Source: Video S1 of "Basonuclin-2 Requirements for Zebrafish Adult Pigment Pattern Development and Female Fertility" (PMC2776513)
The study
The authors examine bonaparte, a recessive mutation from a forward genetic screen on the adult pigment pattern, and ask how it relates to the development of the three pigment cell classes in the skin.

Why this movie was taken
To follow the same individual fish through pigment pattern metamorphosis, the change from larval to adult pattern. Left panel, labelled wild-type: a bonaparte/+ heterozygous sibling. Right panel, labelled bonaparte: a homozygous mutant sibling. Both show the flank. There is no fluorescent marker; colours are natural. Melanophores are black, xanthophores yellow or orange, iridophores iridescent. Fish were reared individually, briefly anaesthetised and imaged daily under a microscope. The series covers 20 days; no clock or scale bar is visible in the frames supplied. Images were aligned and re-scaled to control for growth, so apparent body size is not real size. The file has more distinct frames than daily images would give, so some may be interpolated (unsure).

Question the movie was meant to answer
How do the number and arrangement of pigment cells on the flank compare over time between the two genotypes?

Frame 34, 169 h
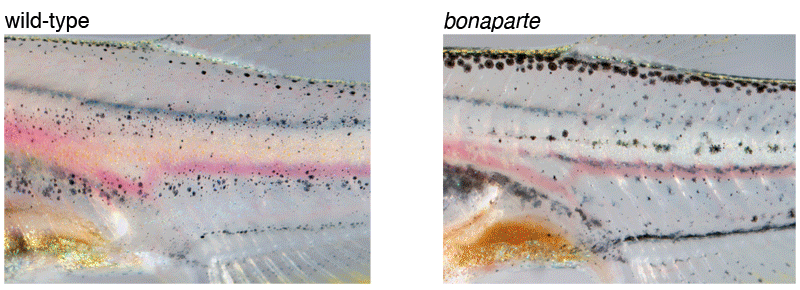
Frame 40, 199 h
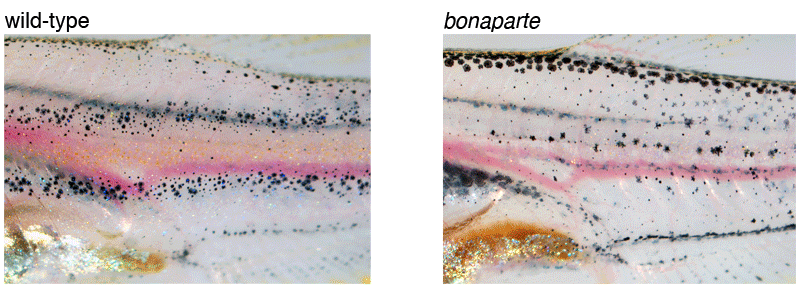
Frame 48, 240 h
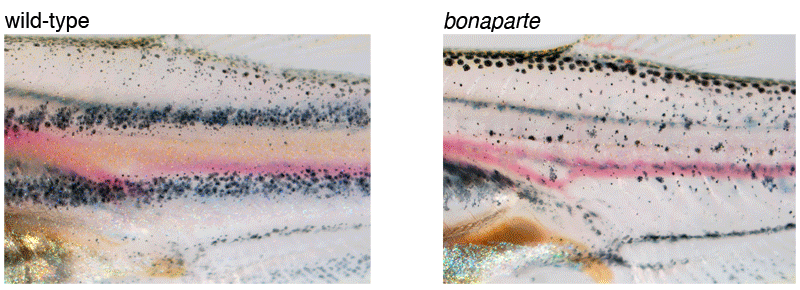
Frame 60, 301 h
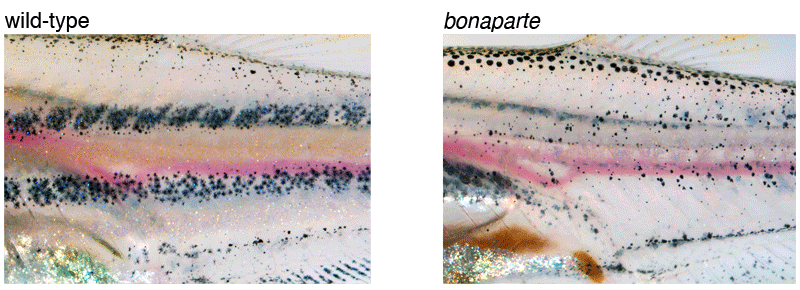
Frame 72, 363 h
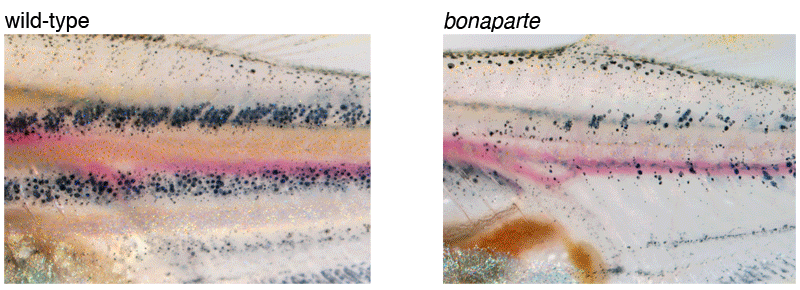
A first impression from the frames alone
The mutant midline clears of large melanophores without a dense interstripe. Seen: large midline melanophores are prominent at 199 h and mostly gone by 301 h, while groups appear or enlarge dorsal to the midline and along the ventral vessels. No dense iridophore or orange xanthophore band is present; orange specks become clear only near 398 h. Established: interstripe iridophores and xanthophores help exclude melanophores. Inference: either sparse cells are enough to clear the midline, another cue acts there, or these are larval cells that die on schedule. Some could also be displaced and reused in the clusters, so the adult clusters might be partly larval in origin.

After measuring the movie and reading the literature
Mutant midline black cells fade in place
In one bonaparte zebrafish, all ten large black cells followed along the rear midline shrank to less than half within three daily images, nearly all close to where they stood, while most black cells followed elsewhere did not, and thin reflective and orange patches were already present around them.

What cannot be tested comes first: the movie has one mutant, no death label, no cell-type reporter and one image per day, so death and cause are inferred.

The first reader saw large black cells vanish from the mutant midline between 199 and 301 h without a dense interstripe. The loss is real. The interval holds five real images, the rest being cross-fades. Posterior midline melanin fell from 107 to 19 by frame 55. Followed with one tracker, 10 of 10 posterior midline cells dropped below half by frame 55, against 4 of 29 cells in all other zones: 0 of 4 anterior midline, 2 of 6 just dorsal, 0 of 11 dorsal flank, 2 of 6 vessel row, 0 of 2 ventral flank. Pigment contraction would have affected those zones too; it does affect frame 60, which I discount.

Most cells shrank where they stood, with a median shift of 2.3 px. Clusters grew from small spots outside the midline. This argues against wholesale reuse, but not conclusively: the melanin lost from the midline (88) resembles that gained by the dorsal clusters (81), and fast movers would be scored as lost. The timing does not match, since between frames 45 and 50 the midline was unchanged while clusters gained 48. One or two cells near (748,153) stay ambiguous.

The interstripe is sparse, not absent. A speckled reflective band surrounds the row at frame 35, and orange specks are enriched there from frame 25. Source Fig 7 shows pnp1+ cells at the mutant midline. No unknown cue is required, but I did not show that local reflective cells predict loss; speck fractions front and back did not support it.

Anterior midline cells go later rather than being spared, 2 of 4 by frame 60. The sibling's row was mostly gone by frame 30. Slower mutant growth could explain that delay. General bnc2 fragility contributes, as Fig 8B shows in-place loss in the ventral flank, yet dorsal flank loss follows only after frame 65.

Fig 1F already displays the row present at 20 dpf and gone at 36 dpf. PMC3667786 states that early larval melanophores at the myoseptum disappear as iridophores and xanthophores accumulate, and that bnc2 mutants retain residual iridophores. PMC4764569 describes clearance by movement in wild type. What is left is a count, a delay and a posterior-first order in one fish: a new case of known biology, of low interest.

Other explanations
1. Displacement and reuse in clusters. Against: 10 of 10 traces end in loss near the start, median shift 2.3 px; clusters begin as small spots outside the midline that enlarge. For: the melanin budget matches (midline -88, dorsal cluster row +81, vessel row +66, frames 40-55), and a cell moving more than about 5 px per day would be scored as lost. But the steps do not match in time: frames 45-50, midline unchanged (51, 51) while the cluster row gained 48. Cells near (748,153) are ambiguous. Wild-type larval cells do move short distances (PMC4764569). As main fate 0.12; for one or two cells 0.35.

2. General bnc2 melanophore loss with no midline-specific cue. For: Fig 8B shows in-place loss in the ventral flank; 2 of 6 just-dorsal cells were lost. Against: 0 of 11 dorsal flank and 0 of 4 anterior midline cells below half at frame 55; dorsal flank loss comes later (57 to 2, frames 65-79). As sufficient cause 0.3.

3. A separate unknown midline cue: not required, not excluded. 0.08.

4. Scheduled larval death independent of neighbours; the delay may be slow mutant growth, as images are re-scaled. Untested. 0.25.

5. Artefact of contraction, lighting or alignment. Rejected for frames 40-55 by the other zones; contributes at frame 60. 0.03.

Rivals overlap and do not sum to one.

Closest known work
Nearest: PMC3667786 (opened). Same: repeated imaging of bnc2/+ and bnc2 larvae; the Fig 3 legend says some early larval melanophores along the horizontal myoseptum disappeared as interstripe iridophores and xanthophores became more abundant (example arrows in the wild-type panel); bnc2 mutants keep residual iridophores, with xanthophores delayed and almost only within those patches. Differs: in the passages read, loss of the mutant midline row is not counted. Its figures were not viewable, so I cannot say what its mutant panel shows. Left as new: a count in one mutant fish, later than the sibling, posterior before anterior.

PMC4764569 (opened in passages): wild-type larval melanophores near the myoseptum move short distances to stripe edges; airinemes from the xanthophore lineage are needed to clear them. Same clearing; differs in genotype and in movement rather than shrinkage in place.

PMC2776513: source, opened. PMC6161917 and PMC4058085: opened by keyword, nothing closer found. PMC3711038: title and abstract only.

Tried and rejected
Claim that anterior midline cells are spared: dropped, because 2 of 4 fell below half by frames 60-65.
Link between weaker reflectance and persistence: dropped. At frame 35 anterior is dimmer (21-28 against 34-45), but bright-speck fractions are similar or higher anteriorly.
Bright-speck fraction as an iridophore count: rejected, as it rises near dark cells and in the dorsal flank too.
Luminance excess across frames: sign changes with lighting.
First tracker merged neighbours; replaced by a uniform one over all zones, which still cannot separate the pair at 745-751.
Orange spot on the cell at (637,142), frame 45, taken for debris: the cell is intact at frame 50.
Tracing cells back to frame 5: not reliable.

